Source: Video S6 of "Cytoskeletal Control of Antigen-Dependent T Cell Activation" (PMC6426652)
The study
The authors use Jurkat T cells expressing one defined T cell receptor (1G4), place them on surfaces coated with different stimulating molecules, and ask how actin dynamics and mechanical force at the contact relate to how the T cell receptor binds its antigen.

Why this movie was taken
It is a fluorescence recovery after photobleaching (FRAP) recording, made to compare the actin cytoskeleton with the plasma membrane in the same cell. One live Jurkat cell is activating on a glass coverslip coated with the peptide-MHC antigen HLA-9V. Left panel, green: actin (actin-SNAP labelled with SNAP-Cell-505). Right panel, red: plasma membrane (CellMask Deep Red). Both panels show the same cell, imaged by confocal microscopy at 37°C. A circular region, defined as 1 µm in diameter, was bleached at full laser intensity in both channels, then followed. No drug is mentioned. Frames are 0.44 s apart, about 44 s in total; the printed clock runs from 0.9 to 43.6 s. Scale bar 5 µm.

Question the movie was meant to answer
After bleaching a small spot, what happens to the bleached region in the actin channel and in the membrane channel, and do the two behave alike or differently?

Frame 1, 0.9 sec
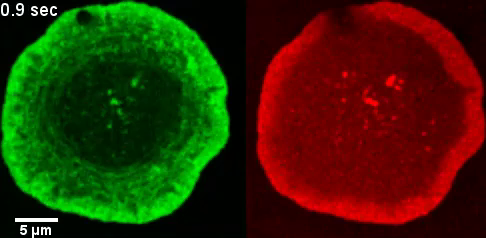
This Jurkat cell has spread its contact with the HLA-9V-coated glass into an activated, synapse-like disc. In T cell synapses generally, WAVE2 and Arp2/3 build branched actin at the edge and push the network inward, while formin-nucleated filaments are gathered by myosin II into concentric arcs farther in [PMC6156151]. The layout here fits that: actin-SNAP is densest in a peripheral lamellipodial band, forms concentric arcs inside it, and is sparse centrally except for a few puncta. CellMask marks a brighter rim, probably because the thin lamellipodium brings upper and lower membranes into one confocal section; the central membrane puncta are probably endocytic vesicles.

The bleach, placed in the actin-rich periphery just inside the edge, has already happened. It tags the actin and membrane dye present there, so the experiment asks how each population moves and is replaced. Actin subunits locked into a crosslinked network can move only with that network or leave by depolymerising, whereas membrane dye can diffuse laterally. Already the actin hole is compact and sharp-edged, about 1.9 µm across, while the membrane gap is blurred and about 4 µm wide along the rim, which suggests that dye began mixing during or just after the bleach. One frame cannot show flow or recovery, so whether the actin mark travels inward remains to be seen.

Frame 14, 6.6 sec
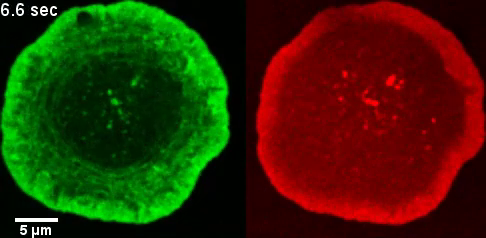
The plasma membrane is refilling its bleach mark quickly, while the actin network still carries its own. CellMask returns progressively: the dark patch is already shallower by 1.8–2.6 s, and by 6.6 s roughly half of the lost signal is back, although the bleached stretch of rim is still about a third dimmer than its flanks. The gap spreads and fades without travelling, as expected if unbleached dye diffuses in laterally from surrounding membrane. This supports the earlier reading that the gap was blurred by early mixing, and shows that the dense actin beneath does not fence off the dye.

Actin-SNAP keeps a compact, dark hole, its interior rising only from about 12% to 17% of the flanking signal, so most of the bleached actin is held in filaments with little exchange over these six seconds. The change is at the outward side: the thin strip between hole and cell edge brightens and thickens, while the outer border of the hole steps back about 0.1 µm toward the cell centre. Labelled actin is therefore appearing first next to the membrane, where new filaments are expected to assemble, and unbleached textures elsewhere in the lamellipodium creep inward too. The edge does not retract, so the older network is probably being pushed inward as new actin is added.

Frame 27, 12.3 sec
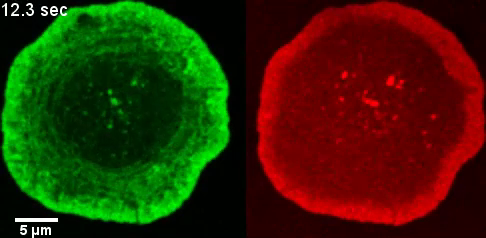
The actin network is carrying its bleach mark inward as new actin is added behind it at the edge. The outer border of the actin-SNAP hole moves a further 0.2 µm toward the cell centre, and the darkest point moves by a similar amount, while the nearby cell edge holds or advances slightly. A crisp band of labelled actin now separates hole from edge where only a thin dim strip stood before. With the edge still in place, this is retrograde flow: polymerisation at the membrane inserts fluorescent subunits, and the older, bleached network is displaced inward. Unbleached texture around the rest of the lamellipodium drifts the same way, at about 0.04 µm/s near the edge.

The hole's interior fills only slowly, to about a quarter of the flanking signal, so exchange of subunits inside the existing network is slower than supply from the edge.

CellMask keeps recovering, with about 70% of the lost signal back and a shallow, broad dimness still at the bleached stretch. It shows no matching inward-moving border, so the two layers move differently even where they overlie each other.

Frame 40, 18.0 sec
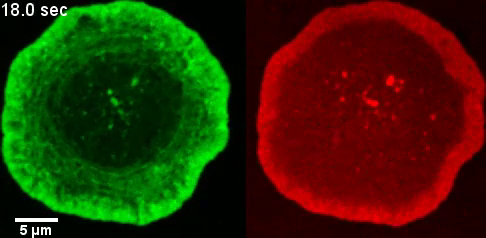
The peripheral actin network keeps moving its bleach mark inward, and the mark is still distinct at 18.0 s. The outer border of the actin-SNAP hole shifts another 0.15 µm inward, and its interior still has under a third of the flanking signal. The inner border advances much less, so the mark is becoming shorter from front to back. Flow that slows with distance from the edge would do this, compressing the network as it approaches the arcs; unbleached texture shows such a gradient here, fast near the edge and several-fold slower 2–4 µm in. Slow subunit exchange probably adds to the gradual filling.

Elsewhere along the edge, a narrow radial slit about a quarter of the way round from the bleach becomes shallower in actin-SNAP, and a CellMask notch at the same place begins to fade with it. This slit is therefore probably a cleft or fold of the lamellipodium rather than a gap in actin alone. The concentric arcs and sparse centre persist, so the contact keeps its architecture while filaments stream through it.

CellMask across the bleached rim is nearly level with its surroundings but still slightly dim, the tail of lateral exchange.

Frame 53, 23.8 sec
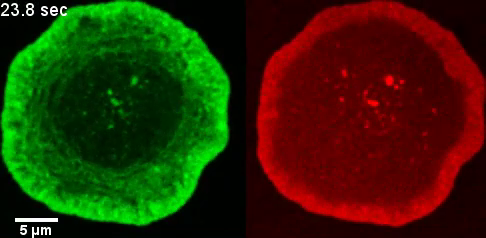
The actin network has moved its bleach mark farther inward without erasing it. The outer border of the actin-SNAP hole gains another 0.17 µm and now lies about 0.65 µm inside its position at 0.9 s, behind a broad band of labelled actin that has been assembled since the bleach. The place that was bleached is already half refilled, mostly because new network has flowed over it; the bleached material itself, now deeper in the lamellipodium, still has only about a third of the flanking signal. The mark looks less conspicuous partly because it is entering a naturally thinner part of the band. Treadmilling therefore accounts for most of the apparent recovery, with slower exchange inside the network.

The radial slit a quarter of the way round from the bleach is now indistinct, and the membrane notch that accompanied it has closed, as expected if a small fold or cleft has flattened. The cell outline and concentric arcs persist.

CellMask at the bleached site approaches its surroundings. Its larger central puncta largely hold position while smaller ones shift or vary in brightness, probably vesicles moving within or through the optical section rather than anything related to the bleach.

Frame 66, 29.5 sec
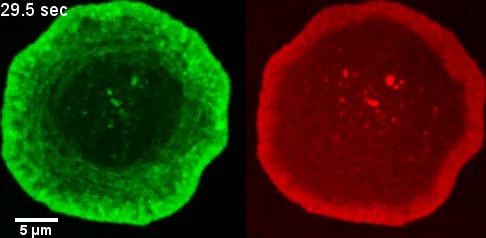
The actin contact keeps treadmilling, and the bleach mark survives as a dim patch at the inner side of the lamellipodial band. Its outer border moves about another 0.15 µm inward and the band of newly labelled actin behind it widens again. The patch still has less than half of the flanking signal, though it now borders naturally thin meshwork and is easy to mistake for it. Gaps among the radial actin ridges deepen and shift, most clearly on the flank beside the bleach on the side away from the former slit, where pockets separate the band from the arcs. They probably mark local differences in Arp2/3-driven assembly, disassembly and inward flow. Inside the band the concentric arcs stand out more clearly, perhaps through filament loss or myosin II bundling, though myosin is not labelled. The outline barely moves, so assembly at the edge and inward flow are nearly balanced.

CellMask stays continuous around the rim and has no counterpart for most actin pockets, so the membrane sheet spans local thinning of its cortex.

The largest central actin puncta coincide with large membrane puncta that stay in place. They may be endosomes carrying branched actin, which the WASH complex builds on endosomes [PMC8265274], although trapped SNAP dye could also contribute.

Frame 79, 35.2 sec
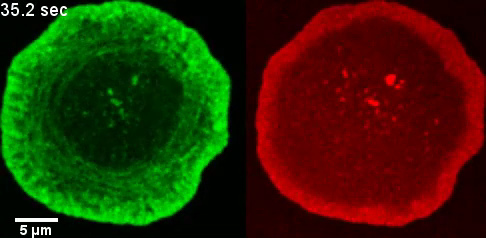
The actin network keeps flowing inward through a stable contact. The outer border of the fading bleach mark moves about 0.2 µm farther toward the centre, and the place originally bleached is now about three-quarters refilled by network assembled since. On the flank noted before, lamellipodial actin is arranged as alternating radial ridges and thin gaps. Several gaps persist through the interval while changing shape and drifting inward, so they are real differences in filament density carried by the flow. Along other stretches of edge the ridges and gaps are less distinct. Local assembly and disassembly are therefore probably out of step around the rim, although bundling could also contribute.

Inside the band, the concentric arcs persist and as a group drift inward much more slowly, around 0.01 µm/s or less, against about 0.04 µm/s in the outer lamellipodium. The actin-poor centre neither closes nor clearly enlarges. Actin arriving from the edge faster than the arcs carry it inward must be removed on the way, so disassembly is probably strong at the inner side of the band.

CellMask stays continuous around the rim without a matching ridge pattern on this flank, which makes folding less likely there. The large central membrane puncta stay in place, while smaller ones vary, probably as vesicles enter or leave focus.

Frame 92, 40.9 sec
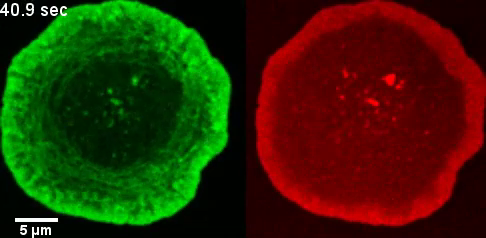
The actin network continues to turn over within a contact that holds nearly constant area. On the ridged flank, the alternating lamellipodial ridges and gaps lose some of their regularity, while small pockets mark the inner margin of the band on the side of the contact opposite the bleach, where dense lamellipodial actin gives way to the arcs. Such shifting patterns fit the earlier idea that assembly and disassembly are locally out of step while the whole band flows inward. The pockets probably form where filaments are dismantled or pulled into arcs faster than they are replaced, but these frames cannot separate those causes.

The bleach mark is now only a faint thin patch against the inner side of the band, about 1 µm inward of where its outer border began. Labelled actin fills the place that was bleached to over 80% of its flanks. The mark has nearly stalled in this interval, as expected where the flow slows near the arcs.

The arcs persist around the sparse centre. Their strands look less sharp at the end, too briefly to count as disassembly. CellMask keeps a continuous rim with no pockets to match most of those in actin, and its large central puncta stay in place.

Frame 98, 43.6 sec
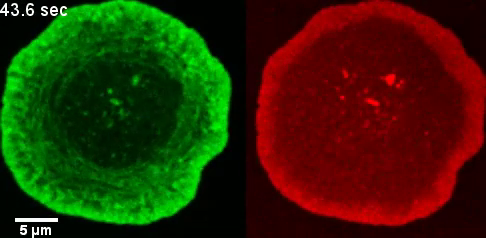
The contact stays in a flowing steady state through the last few seconds: actin is added at an almost fixed outline, streams inward and is removed before the sparse centre. The lamellipodial ridges and pockets shift slightly, and the sharpness of the arcs rises and falls from moment to moment. A faint remnant of the actin mark remains at the inner side of the band. The CellMask rim stays continuous and the large central puncta hold position, while the fine mottling between them fluctuates too quickly to follow as individual vesicles.

Across the movie, the two layers behave differently in the same spot. The membrane gap filled in place, half within about 7 s and nearly all by about 24 s, probably by lateral diffusion. The actin hole instead moved: its outer border travelled about 1.1 µm inward at roughly 0.03 µm/s, with new labelled actin filling in from the cell edge, while the bleached network itself recovered only about half. That is retrograde flow fed by assembly at the membrane. In another Jurkat study, synaptic actin likewise slowed from about 0.1 µm/s at the edge to almost zero at the actin-poor centre [PMC4956410]. The membrane therefore moves largely independently of the cortex beneath it, although this is one spot in one cell.

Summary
A Jurkat cell activating on HLA-9V holds a spread contact: a dense actin lamellipodium outside, concentric arcs inside it, and an actin-poor centre. At 0.9 s, bleaching had left a compact actin-SNAP hole about 1.9 µm wide near the edge and a blurred CellMask gap about 4 µm wide. The membrane gap was shallower by 1.8–2.6 s, about half refilled by 6.6 s and nearly level by about 24 s, without travelling, probably by lateral dye diffusion. The actin hole moved inward: new labelled actin appeared between it and the almost stationary cell edge, and its outer border travelled about 1.1 µm by 43.6 s, near 0.03 µm/s. Its interior filled slowly, still at about a third of the flanking signal at 23.8 s and just over half at the end, when a faint remnant lay at the inner side of the band. Unbleached actin texture drifts inward all round the contact, at about 0.04 µm/s near the edge and below 0.01 µm/s among the arcs. Outline, arcs and centre persisted throughout, so the contact is a steady state sustained by assembly at the edge, inward flow and disassembly, as in T cell synapses generally [PMC6156151, PMC4956410].

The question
The two layers behave differently. The membrane mark spread and refilled in place within seconds. The actin mark kept its shape at first, was carried inward by retrograde flow, and was replaced from the edge side by newly assembled network, so the bleached place refilled (half by about 24 s, about 90% by the end) mainly because fresh network moved over it. The 0.9, 6.6, 12.3, 23.8 and 43.6 s frames show this. A second bleach recording from the same study shows an actin hole moving inward in the same way, at about 0.05 µm/s, while keeping its width. The movie answers clearly that the behaviours differ and that the actin flows while the membrane mark does not. Lateral diffusion and slow subunit exchange inside the network remain inferences. The marks began with different sizes, and the actin hole is about twice the stated 1 µm by this scale bar, so absolute speeds carry that uncertainty. This is one spot in one cell.

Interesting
First, the largest central actin puncta overlap large membrane puncta throughout, yet another bright membrane punctum lacks obvious actin, which argues against simple signal leakage between channels. Some endosomes may carry branched actin. The overlap is fairly certain, but the identity is a guess. Test with Rab and WASH markers, Arp2/3 inhibition and a SNAP-dye control.

Second, the ridged actin flank at 35.2 s has no matching CellMask pattern, but a radial actin slit a quarter of the way round from the bleach has a clear membrane notch that fades with it by about 24 s, and a slit opposite the bleach has a fainter one. Some gaps may be cortical thinning and others folds or clefts. Confidence is moderate; test with volumetric or TIRF imaging of both labels.

Third, the flow slows several-fold between edge and arcs, and the actin mark shortens from front to back as it travels. The network is therefore probably compressed and dismantled at the inner side of the lamellipodium. The slowing is well supported, the cause is a guess; test with speckle tracking, a cofilin marker, and jasplakinolide with or without myosin II inhibition.

